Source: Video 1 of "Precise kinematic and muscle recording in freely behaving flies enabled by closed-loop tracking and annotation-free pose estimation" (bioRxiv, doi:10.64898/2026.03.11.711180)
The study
The authors build Spotlight, a two-camera system on motorized stages that follows an untethered adult Drosophila melanogaster in closed loop, and software to extract limb movements and muscle fluorescence from the recordings.

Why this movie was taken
It is the example of raw data from the system. A fly is filmed from below in a flat glass-floored arena (72 × 48 mm in the paper's experiments). Left panel: behavior camera, infrared light, grayscale, 330 Hz. Right panel: muscle camera, blue excitation and green emission, 33 Hz, showing the calcium indicator GCaMP8m expressed in muscles (green, brighter when calcium rises); this panel is black and unlabelled in the first frame and labelled in the last. Both are played at 0.2x real time. The cameras move with the fly, so its position in the frame is not its position in the arena. The driver line for this movie is not stated. There is no clock or scale bar; native pixel size is about 5.8 µm (behavior) and 5.5 µm (muscle), but the movie may be rescaled.

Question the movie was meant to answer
What can be seen of the fly's body and leg movements, and of muscle fluorescence, in an unrestrained fly?

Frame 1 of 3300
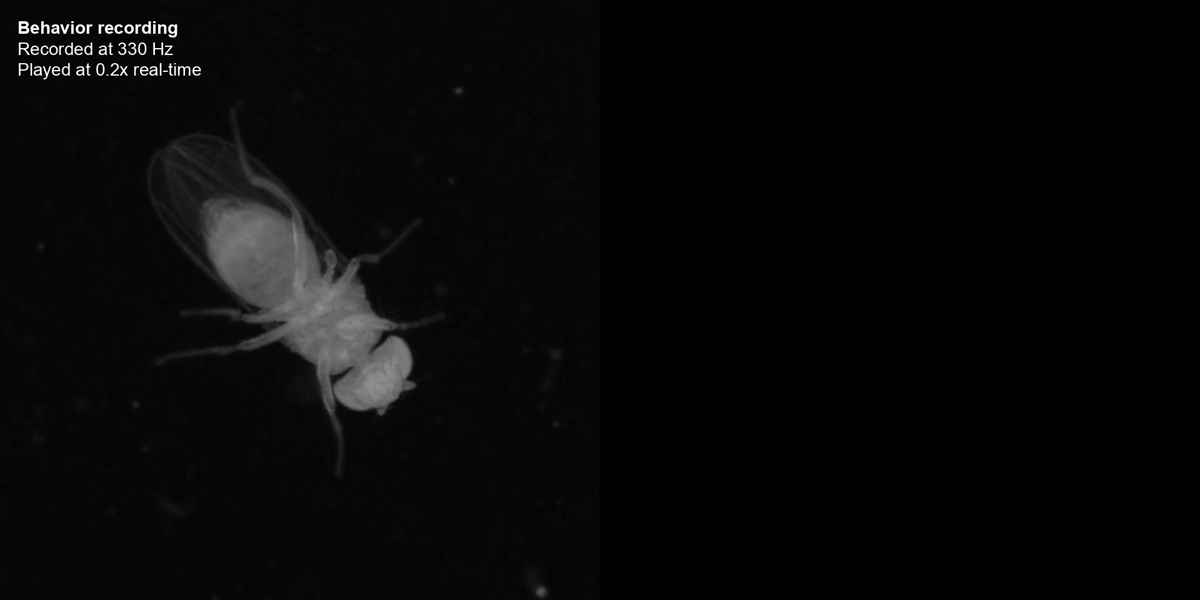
An adult *Drosophila*, seen from below, carries itself on six jointed legs attached to the thorax. Muscles inside the thorax, coxa, femur and tibia pull on the exoskeleton through tendons, and the claws and pads of the tarsi grip the glass. Motor neurons in the ventral nerve cord depolarize these muscles. Calcium then enters the muscle cytoplasm and lets myosin pull on actin. From other work, walking flies alternate stance and swing, often moving three legs together as a tripod, while leg sensory neurons report load and joint angle. GCaMP8m brightens when it binds calcium, so it should show when muscles are activated, though it does not measure force directly. The experiment asks whether that activity can be read alongside limb movement in an unrestrained fly.

The fly is upright on its legs and not flying, with its wings folded back over the abdomen. Its legs are placed asymmetrically: one hind leg reaches back past the abdomen tip, while its partner points sideways, close to the middle leg. This could be a stride, with the trailing leg near the end of stance, but a pause or a hind-leg stretch would look similar in one frame. The muscle panel is blank, so calcium is still unknown.

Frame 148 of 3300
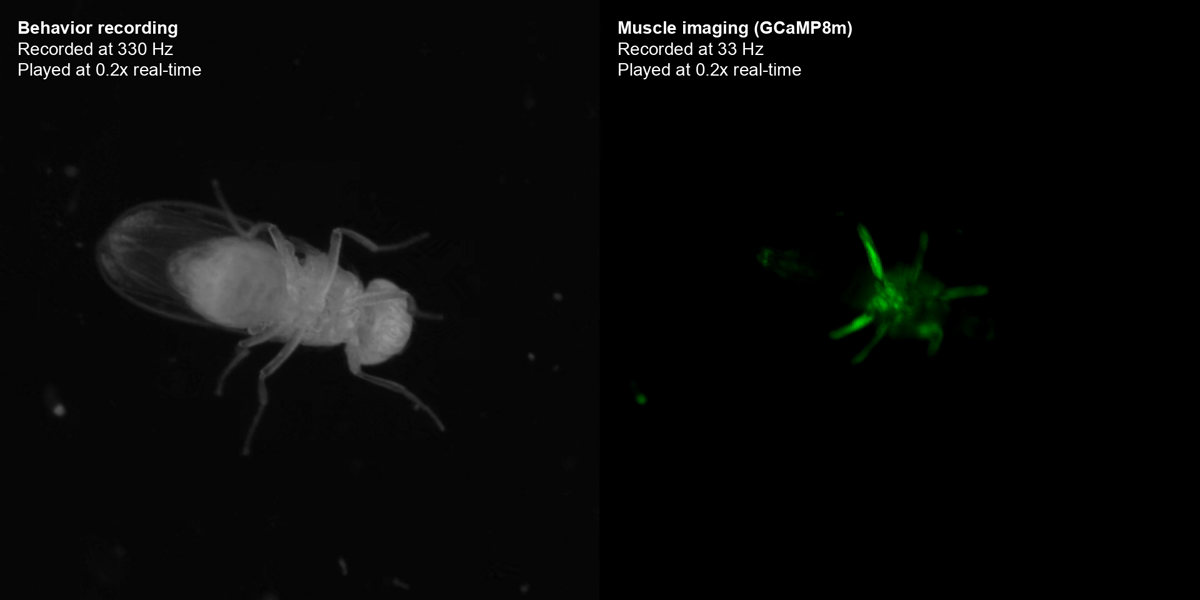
The fly is walking and turning, which settles the doubt in the first note: the trailing hind leg was part of a stride. Its two hind legs take turns reaching back and folding forward, with similar poses about every 36 frames, so roughly four strides fit here, while the middle legs also swing. Motor circuits in the nerve cord are probably driving opposite phases on the two sides. The body swings about 30 degrees, mostly early, and specks on the glass slip backward past the fly as it advances.

GCaMP8m signal now marks the proximal legs and the thorax near the leg bases. The hind femora, which house tibia flexors and extensors, are brightest, especially on the side the fly turns toward. That femur stays bright both trailing and folded forward, so calcium is not tied to one step phase here. Sustained activation, slow calcium decay, indicator level or focus could explain this. The indicator itself needs well over 100 ms to fall halfway in fly visual neurons (PMC10060165), longer than one of these strides. A floor speck glows too, so not all of this light reports calcium.

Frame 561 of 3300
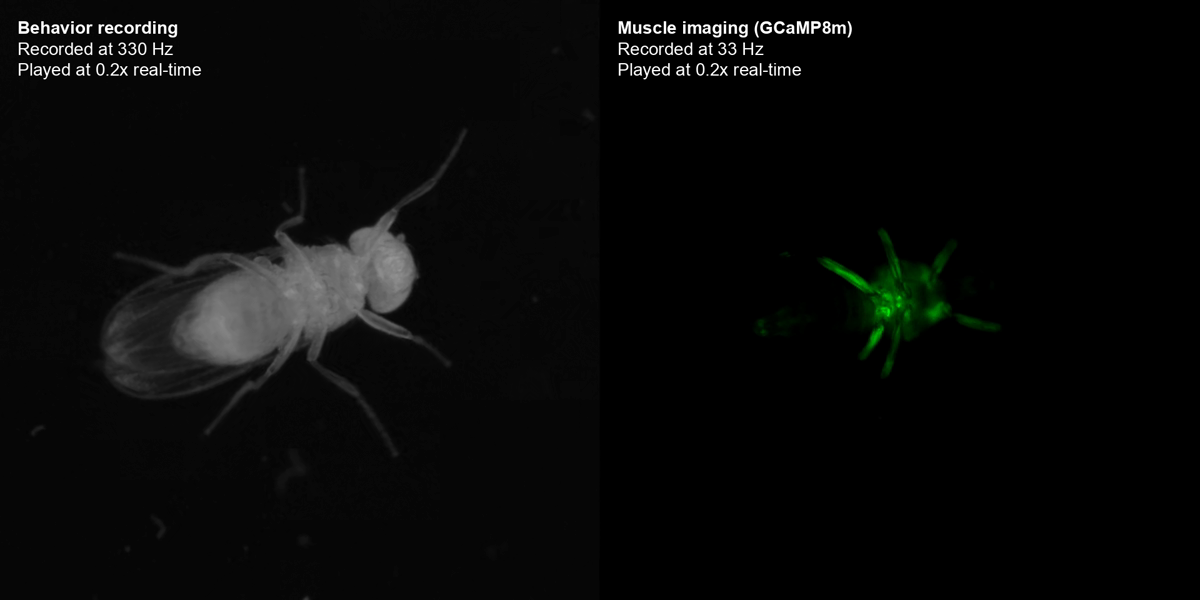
The fly brakes, tilts, walks on, stands still, and then turns. It almost stops early and its trunk rolls to one side for about 40 frames, with the front and middle legs of that side bunched forward, as if it were catching its footing. A little forward stepping follows. From about frame 360 to 475 the legs then hold almost one pose and the glass specks barely shift, a clear pause of about 0.35 s. The late turn, about 35 degrees, begins with repositioning steps nearly on the spot and then runs into forward walking. Descending brain signals probably released the pause and biased the two sides' leg circuits, though these frames cannot show that.

GCaMP8m in the front legs and their bases roughly doubles while the body is tilted, consistent with strong recruitment there, although the tilt also changes the view of these segments. In the pause every leg dims, including the hind femur highlighted earlier: the hind femora lose roughly a quarter to a third of their signal and the leg bases about 40 percent, while the abdominal signal does not fall. The drop therefore fits fewer active motor units better than lost light or focus. Both hind femora brighten again within about 25 frames of the first new steps. The remaining signal could be posture-holding muscle, which slow, low-force motor neurons serve in the fly leg (PMC7347388), or indicator baseline.

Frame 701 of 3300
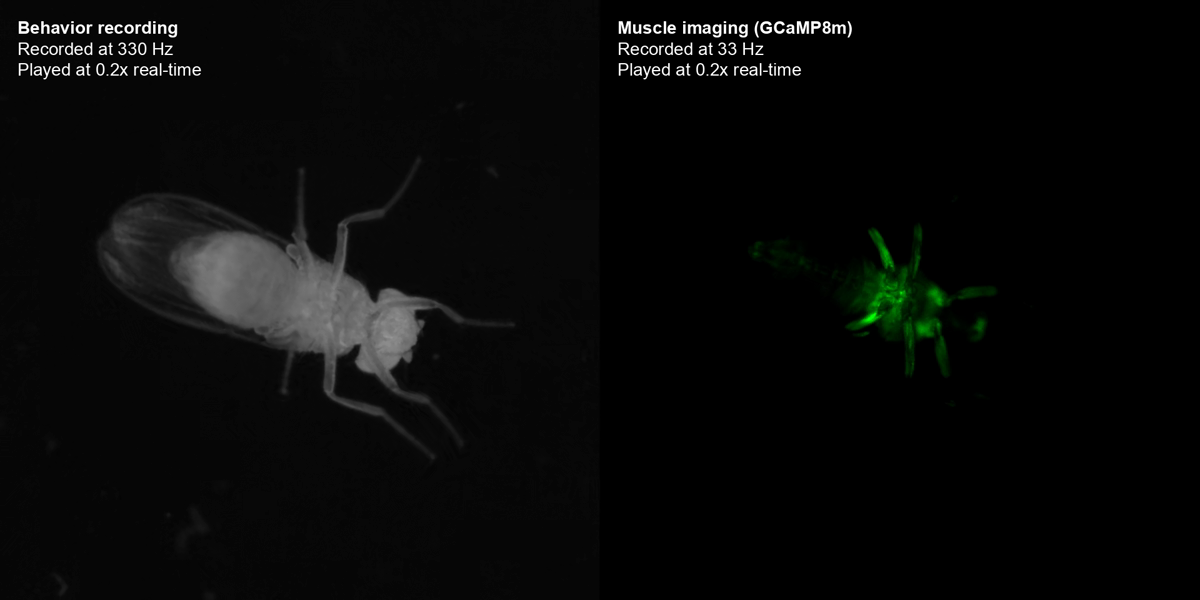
The fly carries its earlier turn a little further, reverses it by about 40 degrees in a quick pivot, then backs up and raises the front of its body. Glass debris ahead of the head recedes, so the fly retreats by about a fifth of its body length. Its outer middle and front legs reach forward, the hind legs are drawn in, and from about frame 650 the antennae drop out of sight, the neck gap closes and the mouthparts come to the leading edge of the head. That is the underside of a fly pitched nose-up. It holds this posture for about 50 frames, shifts its front legs, comes level and turns slightly further the same way. In other work, flies pivot while slowing or reversing (PMC12778575), and moonwalker descending neurons drive retreat (PMC7710706); neither pathway is imaged here.

GCaMP8m in both front-leg bases, mainly the coxae, roughly doubles in the nose-up posture, consistent with coxal muscles supporting the raised fore-body. The coxae also lie more lengthwise to the camera, so viewing angle may add to this. The two hind femora become equally bright because the weaker one rises, not because the stronger one fades, so indicator level alone cannot explain their earlier difference.

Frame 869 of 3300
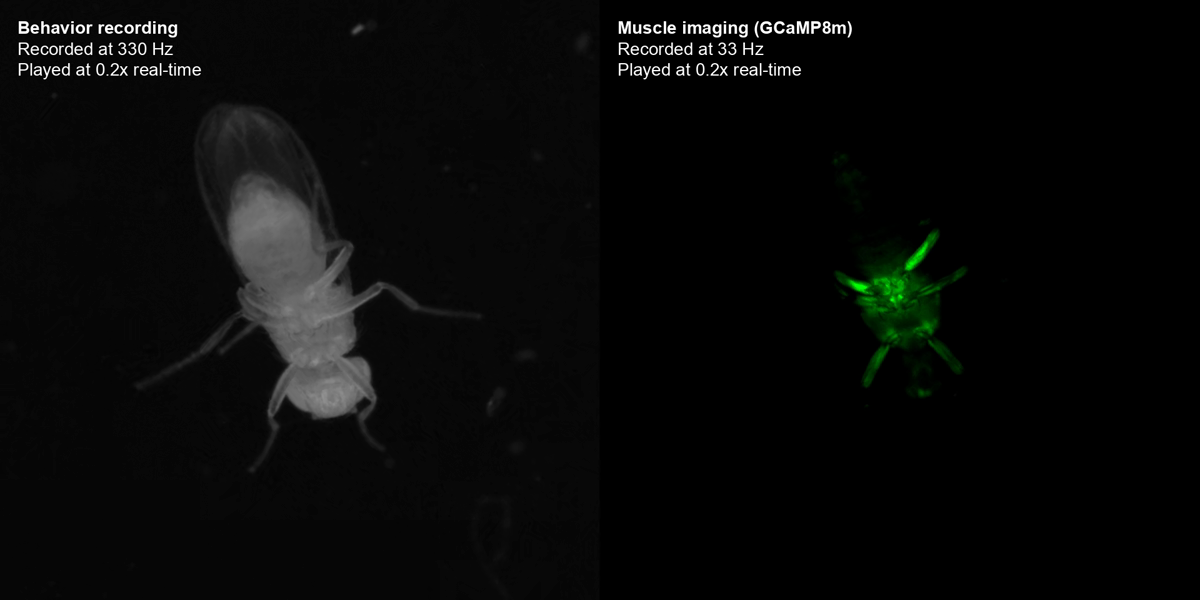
The fly takes a few walking steps, slows, then backs up and turns sharply. First its heading continues about 15 degrees in the direction of the last turn, with the hind legs alternating: the inner one reaches far back while the outer one folds, then the outer one extends. Glass specks slip rearward at first, then shift little as the heading drifts about 10 degrees the other way and the fly almost stops. A fast pivot of about 45 degrees follows, during which debris ahead of the head recedes and the fly moves backward by about a third of its body length. It ends with both hind legs folded in, the middle legs spread wide and the front legs nearly symmetric beside the head. This is a reversing pivot, a maneuver in which other work finds shortened strides on the inner side (PMC12778575). The spread middle legs probably bear load while other legs are repositioned, though contact with the glass cannot be seen.

GCaMP8m brightens in the outer hind femur before the pivot and stays bright from extended to folded. Femoral muscles may be active in both postures, or calcium may outlast a step. During and after the pivot both hind femora and the leg bases brighten together, consistent with wider recruitment for the maneuver, although a brief change in body pitch also alters the view.

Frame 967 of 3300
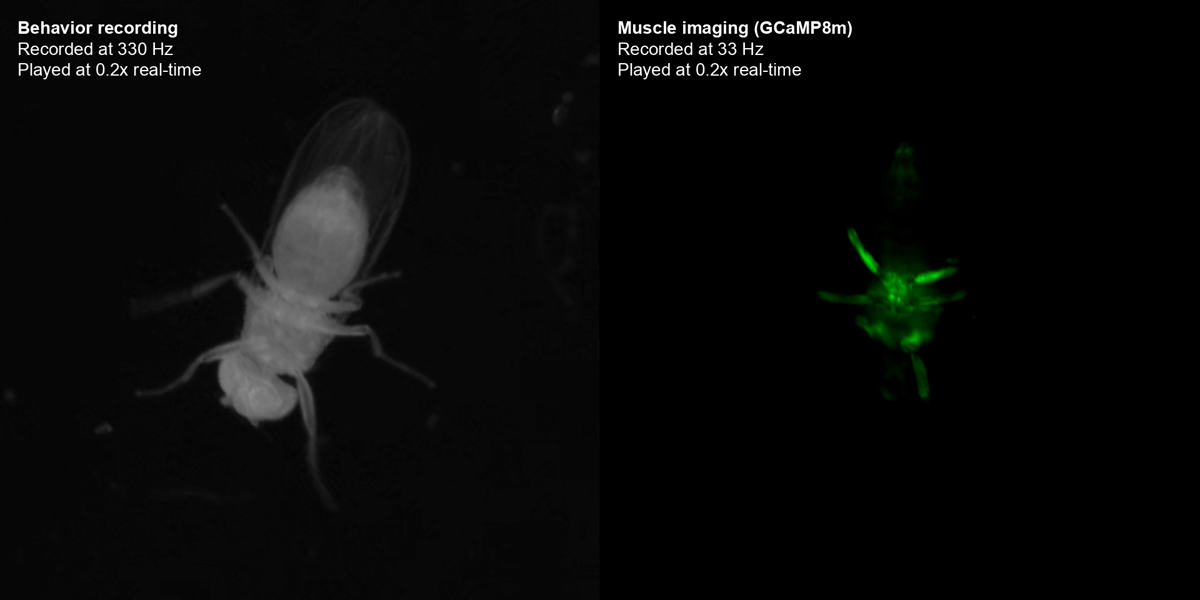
The fly walks forward while slowly turning, then pivots. It first comes round about 15 degrees further in the same direction as the last pivot, and holds that heading for several steps as glass specks slip rearward. The hind legs alternate: the outer one trails beside the abdomen, folds forward and trails again, and the inner one takes the opposite phase. When the inner hind leg trails, the outer middle leg also angles back, a diagonal pairing consistent with tripod coordination. Forward travel then stops, and a fast swing of about 25 degrees follows in the same direction. The outer front leg ends stretched out behind the turning head, probably planted and pushing, while the inner front leg reaches toward the new heading.

GCaMP8m stays bright in both hind femora, trailing or folded, so sustained activation or slow calcium decay again fits better than a signal confined to one step phase. During the pivot the outer front leg and its base brighten, consistent with recruitment for turning; the slower muscle camera shows the body less rotated, so this signal probably slightly precedes the final pose.

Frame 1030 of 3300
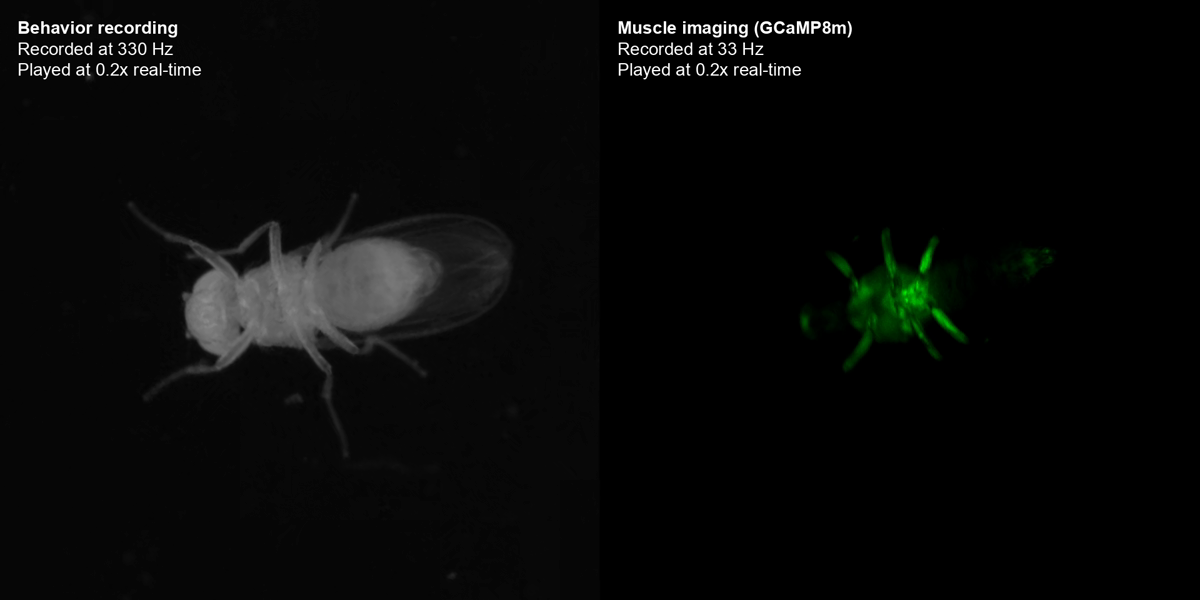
The fly keeps turning the same way, in two quick swings separated by slower rotation. Its heading comes round about 20 degrees, drifts roughly 15 more while the legs complete steps, then jumps about 25 degrees. Between the swings the outer hind leg extends far back as the inner one is drawn in, then they exchange roles. The inner front leg tucks twice and reaches out again toward the new heading, as expected if inner legs pull the body round while outer legs push. Rotation thus seems spread over successive steps, perhaps sustained by a lasting descending turn command.

GCaMP8m in the outer hind femur stays bright from trailing to folded. The inner hind femur looks longer when trailing and shorter when drawn in, but its brightness shows no consistent link to either posture. Leg geometry therefore explains most of the visible change, and step-phase control of calcium is not shown. The outer femur is clearly the brighter of the two, through greater recruitment, indicator level or focus.

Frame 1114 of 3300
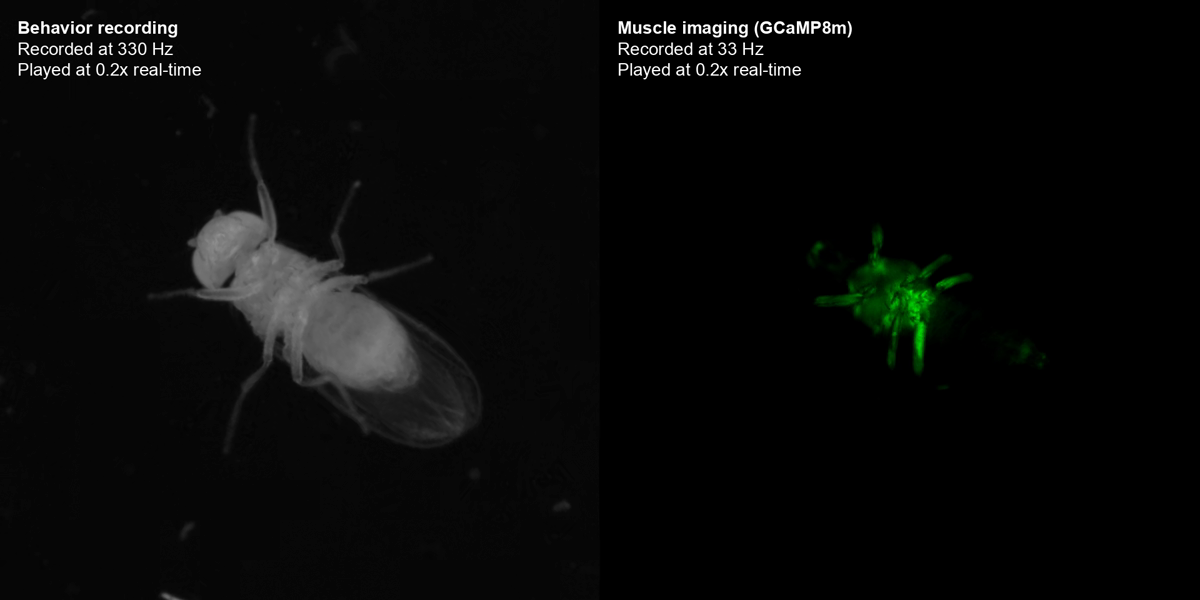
The fly makes a modest turn, walks several steps on a nearly steady heading, then pivots about 30 degrees further the same way. In the steady part its hind legs exchange roles: the outer one trails while the inner one is drawn partly forward, then the outer folds in as the inner reaches far back. The outer middle leg angles back with that inner hind leg, again consistent with a tripod. Glass specks slip rearward, more slowly just before the pivot, so the fly probably brakes and then redirects its leg movements into rotation. It ends with the inner front leg stretched out toward the turn.

GCaMP8m in the inner hind femur again spreads along a longer segment when that leg trails, but it is no brighter there than when the leg is drawn forward. Its brightness peaks briefly between those postures and falls after the pivot, so no step-phase link emerges. The outer femur stays about half again as bright throughout, folded or trailing, so sustained activation or slow calcium decay remains possible there.

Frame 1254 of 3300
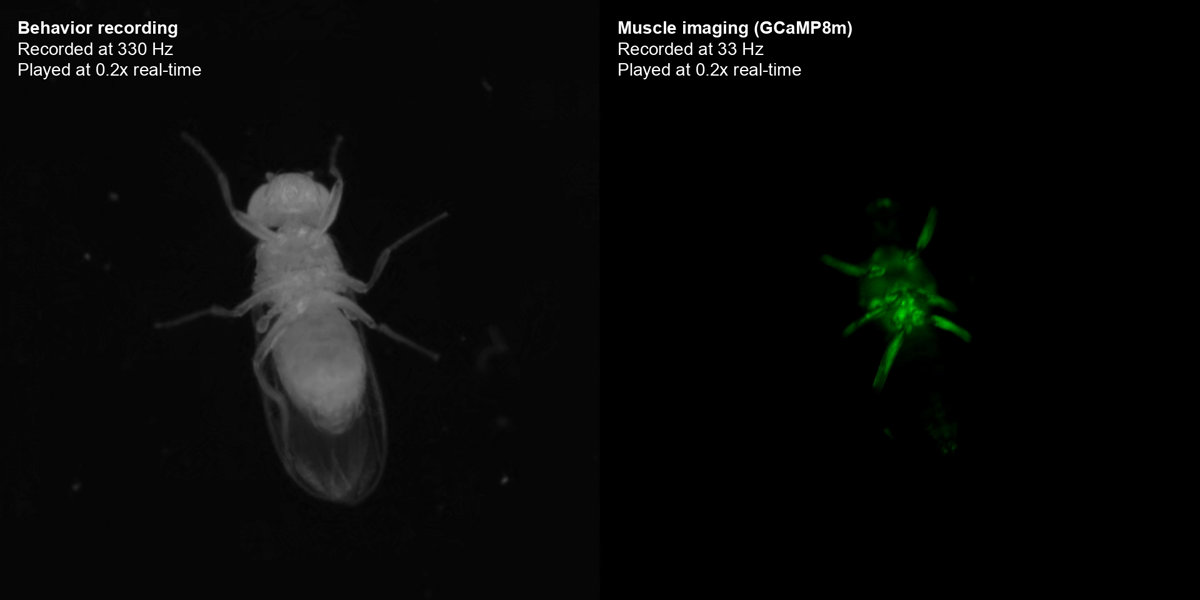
The fly walks on an almost fixed heading, stops for about 0.1 s, then pivots about 40 degrees further the same way in one fast swing. During the walk the hind legs swap roles with a stride of about 37 frames: the inner one trails far back as the outer folds in, then comes forward as the outer trails. From about frame 1190 to 1225 the glass marks barely shift and most legs hold one pose. The outer front leg then stretches out, and the body swings round, with the inner hind leg spread sideways and the outer one lying back along the abdomen. Here rotation starts from a standstill, so a brief descending command probably ends the halt and biases the two sides' leg circuits together.

GCaMP8m falls during the stop in both hind femora and the leg bases, by about 40 percent in the outer femur and 20-25 percent in the others, as expected when stepping muscles are released. While walking, the inner femur is longer and only slightly brighter when it trails, weak support for step-phase modulation. The outer front leg brightens as it reaches out before the swing, consistent with recruitment for the turn, and the hind femora brighten again as the body rotates.

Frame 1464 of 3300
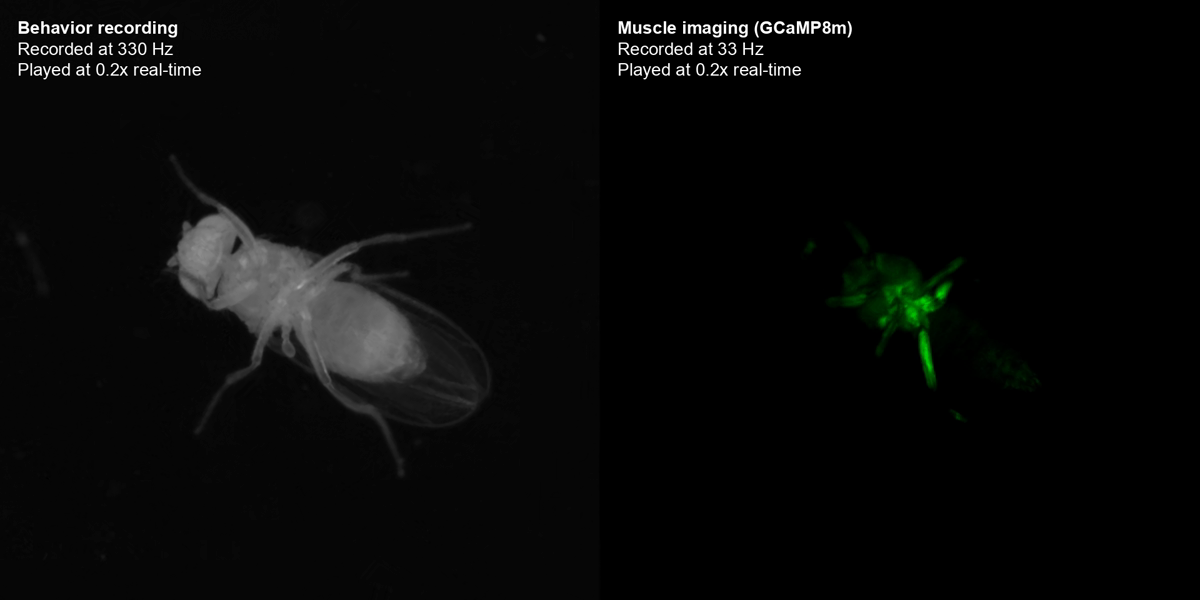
The fly finishes its previous turn, rotating about 15 degrees more, then reverses and swings roughly 65 degrees the other way. The reversal starts gently, then comes as two quick swings with a slower stretch between them, so a strong turn is again spread over several leg movements. In the first swing the new inner hind leg folds in while the outer one trails far back; then they exchange roles, the inner extending as the outer comes forward. By the end the outer front leg reaches ahead while the inner one is tucked beneath the head. Descending drive to the two sides has probably switched in balance, with stepping continuing beneath it.

GCaMP8m in the new outer hind femur is weak before the reversal, even with that leg partly extended, but bright when it trails during the first swing. It remains bright, though looking shorter, once brought forward, so this leg's brightness is not set by step phase alone; turn-related recruitment or slow calcium decay could contribute. The inner hind femur stays bright despite the reversed turn, consistent with sustained activation or higher indicator level.

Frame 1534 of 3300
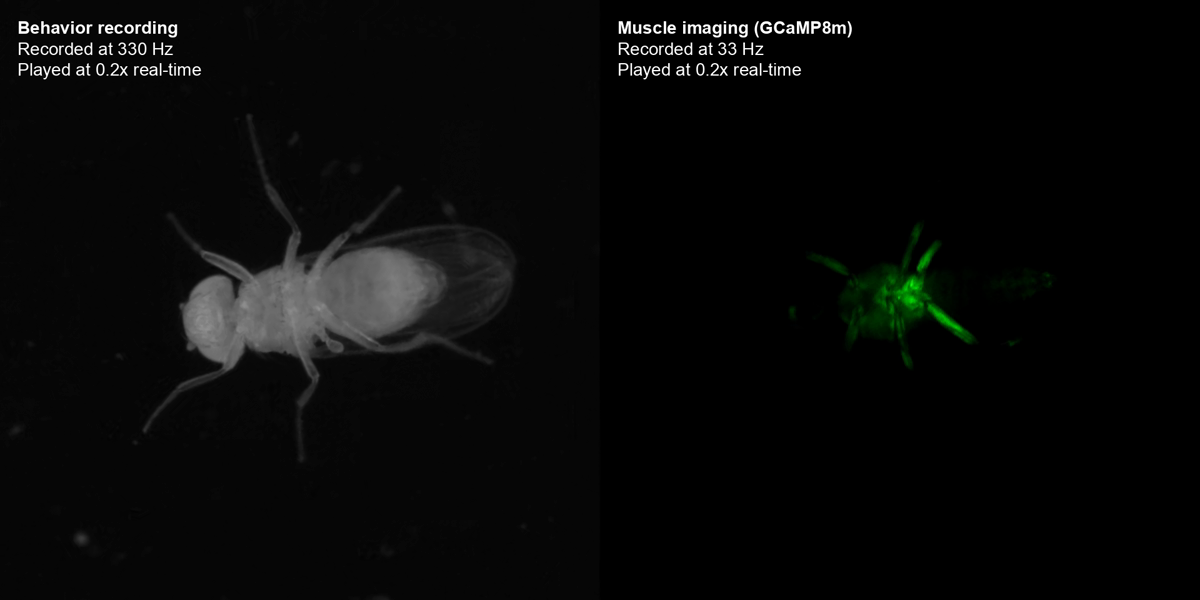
The fly now turns by steady stepping rather than by a burst. Its heading continues the same way by about 35-40 degrees, with a somewhat faster start and then small increments spread over roughly two regular stride cycles, while floor specks slip rearward. The inner front leg reaches toward the new heading, tucks under the head, and reaches out again. The hind legs swap roles in each cycle, and nearly the same whole-leg pose returns about every 35 frames. If each movie frame is one behavior frame, that is about 0.1 s per stride, within known walking rates for flies. Leg circuits therefore probably keep their rhythm while a milder descending bias makes the two sides step unequally.

GCaMP8m keeps the inner hind femur bright through both postures. The outer hind femur looks long and bright when trailing and shorter when drawn forward, so foreshortening still complicates step-phase modulation. The tucked inner front leg is bright at the start; at the end the flexed outer front leg outshines the extended inner one, consistent with front-leg activity during flexion.

